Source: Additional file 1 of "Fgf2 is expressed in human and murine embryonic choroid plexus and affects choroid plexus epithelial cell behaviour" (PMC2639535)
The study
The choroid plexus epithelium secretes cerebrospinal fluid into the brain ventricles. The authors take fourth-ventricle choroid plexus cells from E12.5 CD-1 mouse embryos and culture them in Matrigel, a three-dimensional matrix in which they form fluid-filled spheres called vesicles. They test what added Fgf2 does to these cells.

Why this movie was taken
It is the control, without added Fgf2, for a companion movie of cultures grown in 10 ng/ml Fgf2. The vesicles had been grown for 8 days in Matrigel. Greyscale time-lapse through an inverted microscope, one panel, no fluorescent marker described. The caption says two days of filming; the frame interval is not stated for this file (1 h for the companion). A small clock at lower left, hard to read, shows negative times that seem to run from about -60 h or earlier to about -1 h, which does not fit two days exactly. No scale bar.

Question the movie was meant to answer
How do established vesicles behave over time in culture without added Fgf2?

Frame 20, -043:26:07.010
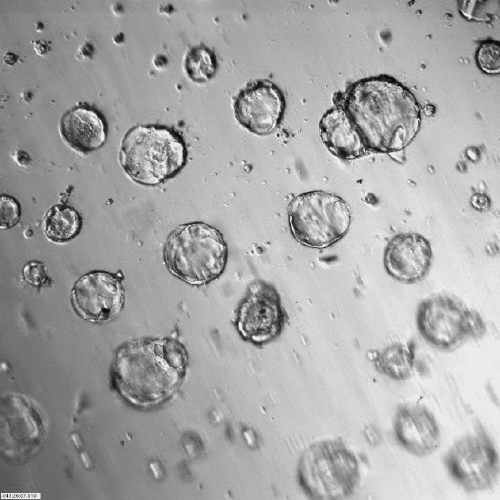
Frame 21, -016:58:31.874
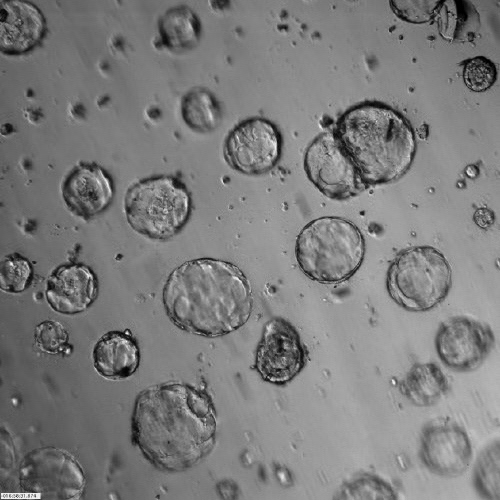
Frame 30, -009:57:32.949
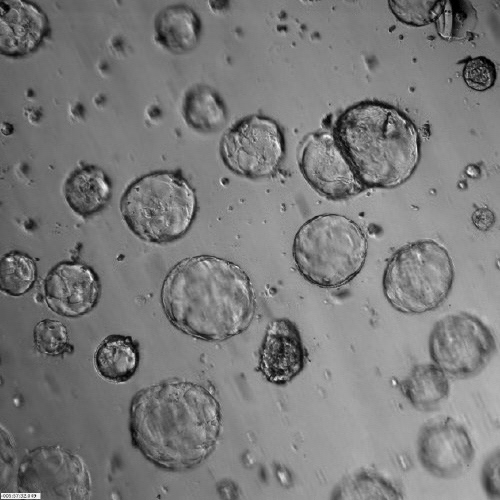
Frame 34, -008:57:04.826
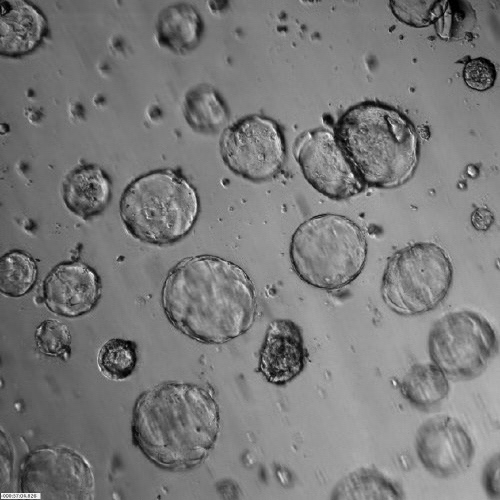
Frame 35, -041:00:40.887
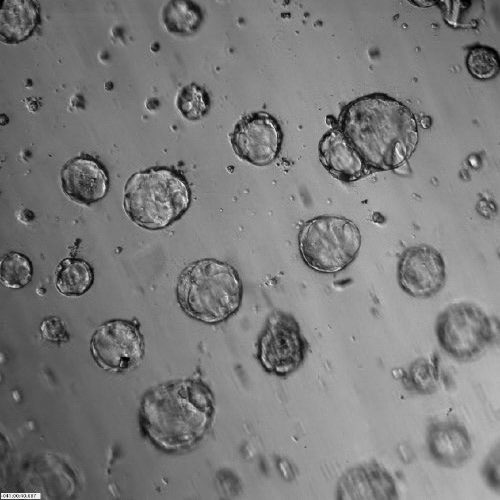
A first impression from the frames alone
The fragment keeps turning once inside the outline, which may report fluid motion in the lumen. Seen: while beside the vesicle (frames 2-20) the fragment keeps nearly the same orientation. Inside the outline it looks different in almost every sampled frame: a dark bar, a flat dark streak, a bright triangle, a thin line. It shifts a little but stays in the same part of the vesicle, which keeps nearly the same size. Inference: an object held in gel should not tumble, so it is probably in fluid or attached to moving cells. Beating apical cilia are one possible driver. Embryonic and neonatal choroid plexus cells carry apical cilia, and motility has been reported in young animals, so ciliary stirring would also support an apical-inward polarity. Other explanations are convection, stage movement rolling a loose shard, or cells crawling beneath it. Because it stays in one quadrant, steady rotation of the whole sphere is less likely.

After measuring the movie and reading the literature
Trapped fragment turns about one nearly fixed tip
One sharp fragment overlapped by one growing ball of brain-fluid-secreting cells keeps changing direction, and for the last eight hours it turns about one nearly fixed tip, which suits an object caught on the wall better than one stirred freely by fluid.

A choroid plexus vesicle in the control movie comes to overlap a triangular shard that first lay beside it. The first reader saw the shard look different in almost every frame and suggested fluid motion, perhaps stirred by cilia. This is one shard in one vesicle.

What could not be tested comes first. The movie has one image per hour and no depth stack, so it cannot show whether the shard is in the lumen, whether it is attached, or what moves it.

The turning is real. Successive-frame correlation of the shard falls from 0.80-0.88 before entry to 0.64-0.68 after, while other patches of the same vesicle stay near 0.8 and a dark dot at 0.93. The vesicle is therefore not rotating as a whole. The clock shows that frames 21-34 and 54-67 are the same hours at two focal depths. The shard's angle agrees between depths (11 pairs, median difference 4 degrees against 39 for shuffled pairs), so this is not a focus artefact. The shard keeps its direction until about -31 h, when its outer end clears the outline, and turns within the next hour.

In the last eight hours it does not tumble freely. In 14 of 14 frames, covering 9 clock times, the upper tip scatters by about 2 px and the lower end by 7-9 px, in both focal series and under every detection setting tried. A fully free object should not keep one tip nearly still. The simplest reading is a shard snagged at the wall.

Two results limit this. Before those hours no fixed tip could be shown, and the turns are larger. The angles look like a slow swing and return, but their order is not significantly smooth (P = 0.10), so nudging by hourly stage moves remains possible. The evidence that it lies off the equator is also weak (sharper in 9 of 11 pairs, with little difference in the rim).

Cells moving the free end is inference. Ciliary stirring is neither shown nor strictly excluded; a review describes choroid plexus cilia as only weakly and transiently motile around birth.

In the companion movie one shard at a vesicle rim also rocks slowly; none turns inside. The paper mentions only pulsation, and none of its six figures shows the event. Slow movement of confined epithelium is well known; I found no report of a rigid particle moved this way. It is a true but incidental observation. Fast imaging and a depth stack would decide it.

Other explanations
1. Stage moves or convection nudging a loose or hinged flake (about 20%). For: hourly sampling, angle order not significantly smooth (P = 0.10), larger irregular turns earlier. Against: a fully loose flake should not keep one tip within about 2 px.
2. Shard outside the lumen, above or below the vesicle, moved by the wall sliding past it (about 15%). For: only a projection is seen; corner overlaps the rim. Against: nothing decisive. It differs from the best account in which side of the wall the shard lies.
3. Ciliary stirring of luminal fluid (about 10%). For: choroid plexus cilia form at about E11 and are transiently motile around birth (PMC4325912). Against: the same review describes weak, randomly oriented beating; one tip stays nearly fixed in the last 8 h. Not tested: hourly frames cannot see beating, and a tethered shard could still be moved by flow.
4. Rotation of the whole vesicle (under 3%). Against: the dark dot and wall patches keep their place.
5. Focus or display artefact (under 2%). Against: agreement between focal depths.

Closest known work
Nearest opened: PMC4686989 (passages), coherent angular motion of confined epithelial cells, citing rotating mammary acini. Same: slow movement of confined epithelium. Different: there the tissue rotates; here tissue landmarks stay and one foreign shard turns. What is left as new is only that single incidental event.
PMC4325912 (passages opened): choroid plexus cilia, weak transient perinatal motility; bears on the proposed driver, no vesicles or trapped objects.
PMC2639535 (opened): source; pulsation only.
PMC12714399 and PMC10859488: abstract openings only, rotational collective migration and choroid plexus organoid fluid; neither mentions a trapped particle there.
Searches for a particle engulfed by, or moving inside, an epithelial cyst gave no match.

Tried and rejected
My own stronger claim of a smooth slow swing was tested and not upheld (permutation P = 0.10), so it is now only suggestive. A fixed tip through all hours was looked for and not found. First bar-end detection was contaminated by wall texture and failed circle fits; replaced by a check and checked with nine settings per series in a check. Detection failed in frames 45-47. Angles for frames 23, 27, 49, 55, 56 and 60 are unreliable. A check gave no output and was rerun as a check. Whole-vesicle rotation and focus artefact were checked and do not fit. Changing inner rings in the lower-right vesicle were not used.

